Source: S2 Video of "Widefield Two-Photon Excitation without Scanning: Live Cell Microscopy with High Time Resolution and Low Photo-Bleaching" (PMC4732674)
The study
The authors light the whole field at once with a stationary, weakly focused femtosecond-pulsed laser beam, instead of scanning a focused spot, and record with a camera. They test this for live-cell imaging and compare it with single-photon widefield excitation.

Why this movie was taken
It demonstrates the rate of image capture and serves as a check on the source of the fluorescence signal. Live primary rat hippocampal neurones, cultured for 11-14 days, are loaded with Fluo-4 AM (shown in grey, brighter when calcium rises) and imaged at room temperature under constant irradiation; no drug is mentioned for this movie. Top: the camera image, with three regions of interest (1 white, 2 red, 3 green) in three adjacent cell bodies. Bottom: the intensity traces in the same colours, axis 250 to 600, drawn as time passes. Acquired at 100 Hz; the printed clock runs from 29.29 to 39.37 s, in 253 movie frames (about 0.04 s apart). Scale bar 15 µm. The paper does not identify the other bright objects.

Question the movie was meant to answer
Does fluorescence change over time in each of the three cell bodies, and how do the three compare?

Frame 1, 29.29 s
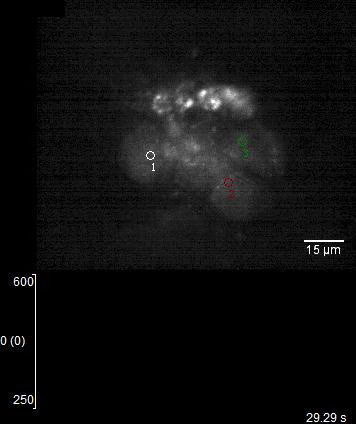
These rat hippocampal neurones have had 11-14 days in culture, an age at which such cells have usually formed synapses and often fire spontaneously. Fluo-4 AM enters as an ester, and cellular esterases trap it inside, where it brightens on binding calcium. In neurones generally, action potentials open voltage-gated calcium channels, so calcium in the cell body jumps within tens of milliseconds, then falls over hundreds of milliseconds to seconds as pumps, exchangers and the endoplasmic reticulum clear it. With no drug mentioned, any transients here would probably be spontaneous. Synchronous rises in the three cell bodies would suggest shared synaptic drive, whereas a steady shared decline would fit bleaching under constant irradiation.

At 29.29 s the three neurones look dim, compatible with low resting calcium, but no trace has been drawn yet and one frame cannot establish a baseline. Cell 1 glows diffusely, cell 2 is similarly faint, and cell 3 is darkest around its region, with small puncta toward its far edge. Brightness also depends on dye loading and focus, so these differences do not rank calcium levels. The much brighter, granular bodies beside them are unidentified; they may be unhealthy cells or debris holding dye in compartments.

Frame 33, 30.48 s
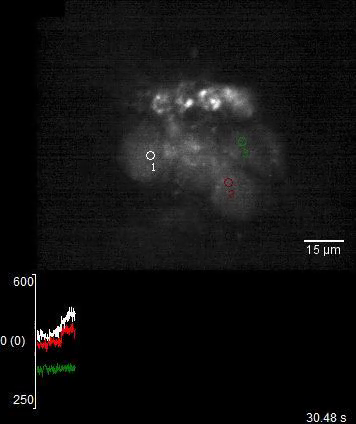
Calcium is probably rising in cells 1 and 2, and in the granular tissue between them, while cell 3 stays near rest. Fluo-4 in cell 1 holds at about 440 until roughly 29.8 s, creeps upward, then climbs faster from about 30.0 s to level off near 500 by 30.3 s. Cell 2's region goes from about 415 to 455-460, most of it in a jump of about 0.1 s near 30.05 s. Cell 3 stays close to 355.

The tissue between cells 1 and 2 also jumps within about 0.1 s, whereas cell 1's region takes about 0.3 s. In cultured hippocampal neurones, calcium rises first in dendrites and later in the cell centre and nucleus (PMC9795003), so the tissue may hold fast-filling neurites while the large cell body lags. Several spikes or sustained synaptic depolarisation could also prolong cell 1's rise, and release from stores could add to it.

The shared onset suggests common input. Region 2 sits where its cell meets this tissue and probably collects light from both, but the rest of cell 2 brightens too. Cell 3's flat trace argues against a laser fluctuation and could mean that it is silent, outside this circuit or poorly loaded. Bleaching cannot explain a rise.

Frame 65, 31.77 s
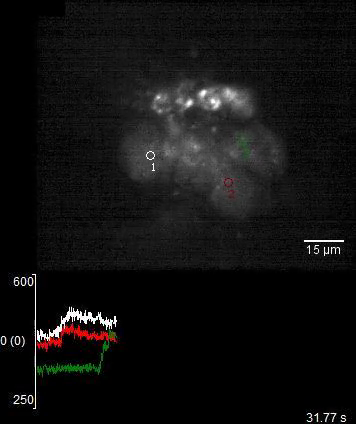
Calcium now surges in cell 3 and in a process that belongs to it, while cells 1 and 2 are clearing theirs. Region 3 stays near 355 until about 31.25 s, jumps to roughly 410 within about 0.1 s, pauses briefly, then steps to about 445 by 31.55 s before starting to ease. The whole cell body brightens, together with a small bright swelling beside it and a thin line leading past the unidentified bright bodies, roughly 25 µm long. So cell 3 is neither silent nor too poorly loaded to report, and its calcium signal extends into a neurite.

The steep climb suggests spikes or a sustained depolarisation opening voltage-gated calcium channels in both places, though no voltage was recorded. Two closely spaced bursts could give the two steps; the far side of the cell body gets most of its rise in the first. The surge begins over a second after the rise in cells 1 and 2, and neither rises with it, so one shared synaptic volley did not drive all three; delayed network input or independent firing both remain possible.

Region 1 sags from about 500 to 475 and region 2 from 455 to 430, both still above their starting levels. Pumps, exchangers and store uptake probably explain this slow fall, perhaps slowed by room temperature. Cell 3's flat baseline before its surge argues against substantial bleaching.

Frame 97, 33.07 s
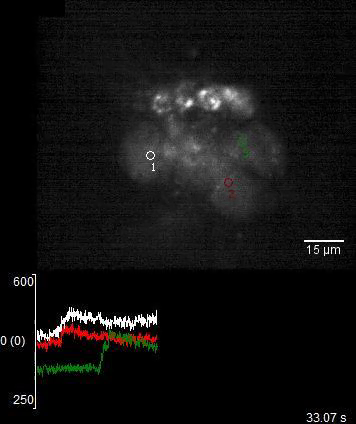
Cell 3 is now clearing its calcium load, its process faster than its cell body, while cells 1 and 2 hold above their starting levels. Fluo-4 in region 3 stays near 440 at first, then slides without obvious steps to about 405 by 33.07 s, so it has shed roughly 40% of its rise. The swelling on its process is almost back to its earlier brightness by then. In neurones generally, thin processes clear calcium faster because they have more membrane for their volume, which fits this difference. With no new upward step, strong entry has probably ended, and pumps, exchangers and store uptake are outpacing any residual influx. The dye itself buffers calcium and, along with room temperature, may stretch the recovery in the cell body.

Cell 1 stops falling at about 475 and creeps up to about 483, a small drift also present across its cell body; cell 2's region settles around 430. These shelves suggest that low-rate firing or store leak is matching or slightly exceeding removal, though slow clearance could look similar in cell 2. Cell 3 declines while cell 1 does not, which fits separate calcium handling better than bleaching or a change in laser power. Neither neighbour shows a clear surge following cell 3's.

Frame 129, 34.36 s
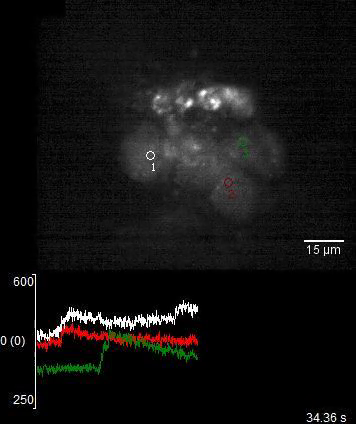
Cell 1 takes in calcium a second time, this time without cell 2. Region 1 had crept from about 475 to 485, then steps up at about 33.65 s and reaches roughly 515 by 33.9 s, before easing to about 505. The step is only about half the size of its first rise, but it starts from calcium that was never fully cleared, so it peaks higher. The quick onset suggests a brief spike burst or depolarisation opening voltage-gated channels, and the preceding drift may reflect growing subthreshold or low-rate entry.

The change differs across cell 1. Its side facing the central tissue peaks by about 33.75 s and begins to fall, while the far side steps up and then keeps brightening slowly. Calcium may enter most strongly near the processes on that side and spread inward, or store release may prolong the signal further in.

Region 2 stays near 425-430 and the rest of cell 2 does not brighten, so whatever drove cell 1 did not visibly recruit it; shared input, if present, is intermittent. It also shows that light spreading from cell 1 is too weak to create a rise in region 2. Cell 3 keeps clearing, to about 385, and has now lost roughly two thirds of its rise. One cell rising, one level and one falling again points to separate calcium dynamics, not a change in laser power.

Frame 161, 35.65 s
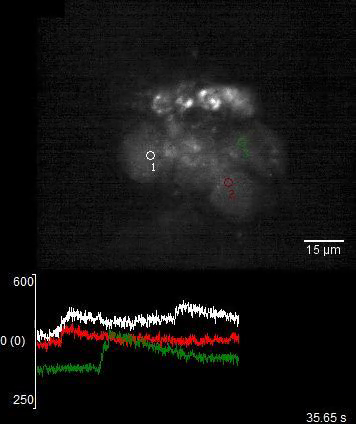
Cell 1 is clearing its second calcium load unevenly, while cell 3's recovery has nearly stalled. Region 1 slides from about 505 to 485, roughly its level just before the second step. Its far side brightens until about 34.7 s before it falls, so the cell body as a whole still holds about half of the added signal at 35.65 s. Extrusion and store uptake are therefore slower overall than region 1 suggests, and calcium may still be redistributing inside the cell. No new step interrupts the fall, which fits a brief entry that has ended.

Cell 3 eases from about 385 to 382 by roughly 35.0 s, then stays almost flat, still more than 25 above its resting level. Cells 1 and 2 formed similar shelves after their first rises. In other neurones, mitochondria take up calcium during a load and release it slowly afterward, which can hold such a plateau; low-rate firing is the alternative.

Cell 2 stays near 430 and lifts to about 437 after 35.35 s, with a similarly slight lift over its cell body; this may be a very small transient, but it is too close to the noise to be sure. Cell 1 is still falling then, so no shared surge is evident.

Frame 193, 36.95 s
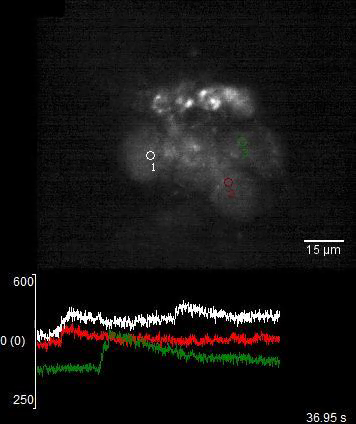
No neurone takes on a clear new calcium load in this interval; all three are in slow recovery or near balance. Region 1 stops falling at about 485, then holds or drifts up to roughly 490, close to its level before the second step and still about 50 above its starting signal. The rest of cell 1 catches up, losing most of what it still held of the second load. Returning to nearly the same shelf after an added load suggests that entry and removal balance at an elevated level, perhaps through low-rate firing or slow mitochondrial release, though neither is measured here.

Cell 3 eases from about 380 to near 370, so its apparent plateau was probably a slow tail of clearance rather than a true balance; it remains above its resting 355. Bleaching is an unlikely cause of this decline, because cell 1 does not fall with it.

Cell 2's earlier lift fades, and a similar small one near 36.4 s also subsides toward 430. These wobbles barely exceed its noise, so they do not establish firing.

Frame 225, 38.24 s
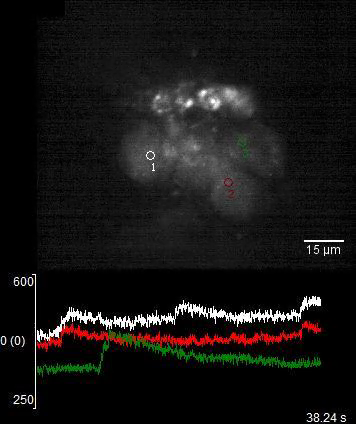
Cells 1 and 2, with the granular tissue between them, take in calcium together again, as they did in their first rise, while cell 3 has nearly finished clearing. Just after 37.6 s, Fluo-4 in region 1 climbs from about 490 to 525 within roughly 0.2 s and peaks near 530, and region 2 steps from about 443 to 468 at nearly the same moment. The repeated pairing, again spanning the tissue between the cells, revives shared synaptic input or a connection running through it. Because cell 1's second surge bypassed cell 2, that coupling would have to be intermittent.

The body of cell 2 is slower than region 2: it brightens until about 38.0 s and then holds, while region 2 peaks by 37.75 s and has already lost about half its step. The fast rise and early fall resemble the central tissue, as does a small creep from about 430 beforehand that the lower part of cell 2 lacks. So region 2 probably mixes fast signals from neurites at the junction with a slower signal from its cell body, and the creep may be entry into those neurites.

Cell 3 reaches about 364, having cleared close to nine tenths of its rise. Its lack of a matching step argues against a laser jump and suggests that this input did not recruit it.

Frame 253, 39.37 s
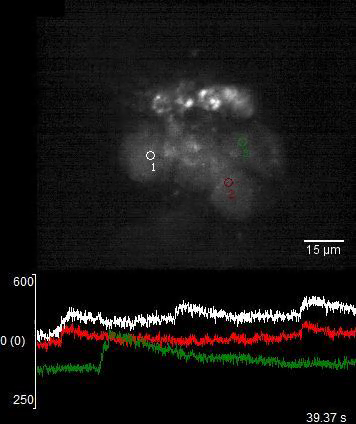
Cells 1 and 2 are clearing their shared calcium load at rates that differ from place to place, with no new surge in any cell. Region 2 falls from about 456 to 445-450 by roughly 38.6 s and then levels, having lost most of its step, but the rest of cell 2 keeps more than half of its gain. The quick part of region 2's recovery is thus probably neurites at the junction, and its cell body clears as slowly as its neighbours. Region 1 falls to about 518 by 38.4 s and then eases to about 510, keeping roughly half of its rise, and the cell body as a whole keeps a little more. Room temperature and dye buffering could slow extrusion and store uptake in both.

Cell 3 stays near 365-370, about 10-15 above its starting level. A slight upward drift in its region is not matched across its cell body, so it does not show a new load.

Over the whole record, all three neurones show calcium transients: cell 1 has three steps on a raised floor, cell 2 two smaller ones paired with cell 1's first and third, and cell 3 one large, separate surge that also filled a process. That fits intermittent shared drive to cells 1 and 2, though two coincidences cannot prove a connection. The cell-specific timing indicates cellular calcium signals rather than laser fluctuation or bleaching.

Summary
Fluo-4 reports calcium in three neighbouring neurones, where depolarisation probably opens voltage-gated channels and pumps, exchangers and stores then remove the load. Voltage was not recorded; in cultured cortical neurones such signals arise from spikes on plateau depolarisations and sometimes from subthreshold depolarisation alone (PMC11452489), so spiking is inferred. Cells 1 and 2 and the granular tissue between them rise together from about 30.0 s, the regions in cells 1 and 2 to roughly 500 and 455-460. Cell 3 stays near 355 until about 31.25 s, climbs to about 445 by 31.55 s, filling a process as well as the cell body, and declines over several seconds. Cell 1 steps up alone at about 33.65 s, to about 515. Cells 1 and 2 and the tissue between step up again just after 37.6 s, to about 530 and 468. By 39.37 s region 1 has eased to about 510 and region 2 to 445-450, while region 3 sits near 365-370. No region clearly returns to its starting signal, so clearance is slow relative to the intervals between loads, or low-level entry persists. Room temperature and calcium buffering by the dye could both contribute.

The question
Yes, fluorescence changes in all three cell bodies, and the movie answers this clearly. The drawn traces at 31.77, 34.36 and 39.37 s show it best, and subtracting earlier images from later ones shows each rise confined to particular cells. Cell 1 has three rises on an elevated floor, cell 2 has two smaller ones coinciding with cell 1's first and third, and cell 3 has one separate, large rise. These different timings, while the much brighter unidentified bodies stay within about 2% of their mean, argue against laser fluctuation or bleaching. The study's bleaching movie agrees: two-photon illuminated cells did not dim overall in 590 s. The comparison of size is only partial: raw intensity depends on loading, focus and background, and region 2 follows the tissue at its edge more closely than the rest of its cell. The cause of the pairing is unresolved.

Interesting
1. Cells 1 and 2 rise together twice, with the tissue between them, but cell 1's second rise bypasses both that tissue's far end and cell 2. This could mean intermittent shared synaptic input or an unreliable connection. Light spread from cell 1 alone is unlikely, since its solo rise leaves region 2 flat, but shared neurites could still contribute. The study's antagonist movie, from another field, shows large transients before NBQX and DL-AP5 and none after, which supports synaptic drive; its flat signal sits above the earlier peaks, so a changed resting signal is a caveat. Confidence is low to moderate. Paired patch clamp and antagonists applied to this field would test it.

2. Cell 1 starts near 440 and its later loads begin from about 485-490, so calcium seems to accumulate. Low-rate firing, mitochondrial release or stress from constant irradiation could explain this. The raised floor is clear, its cause is not. Tetrodotoxin, blocking mitochondrial calcium release and varying laser power would separate these.

3. Calcium behaves differently in different parts of a cell. Cell 3's process clears within about 1.5 s while its body takes several seconds, and the far side of cell 1 keeps brightening for about a second after the side facing the central tissue has peaked. Thin processes clearing faster, inward spread from sites of entry, or release from stores could explain this. I am fairly confident of the timing differences, not of the mechanism, since widefield images overlay cells at different depths. Sharper optical sectioning, store depletion with thapsigargin and a lower-affinity dye at 37 °C would test it.

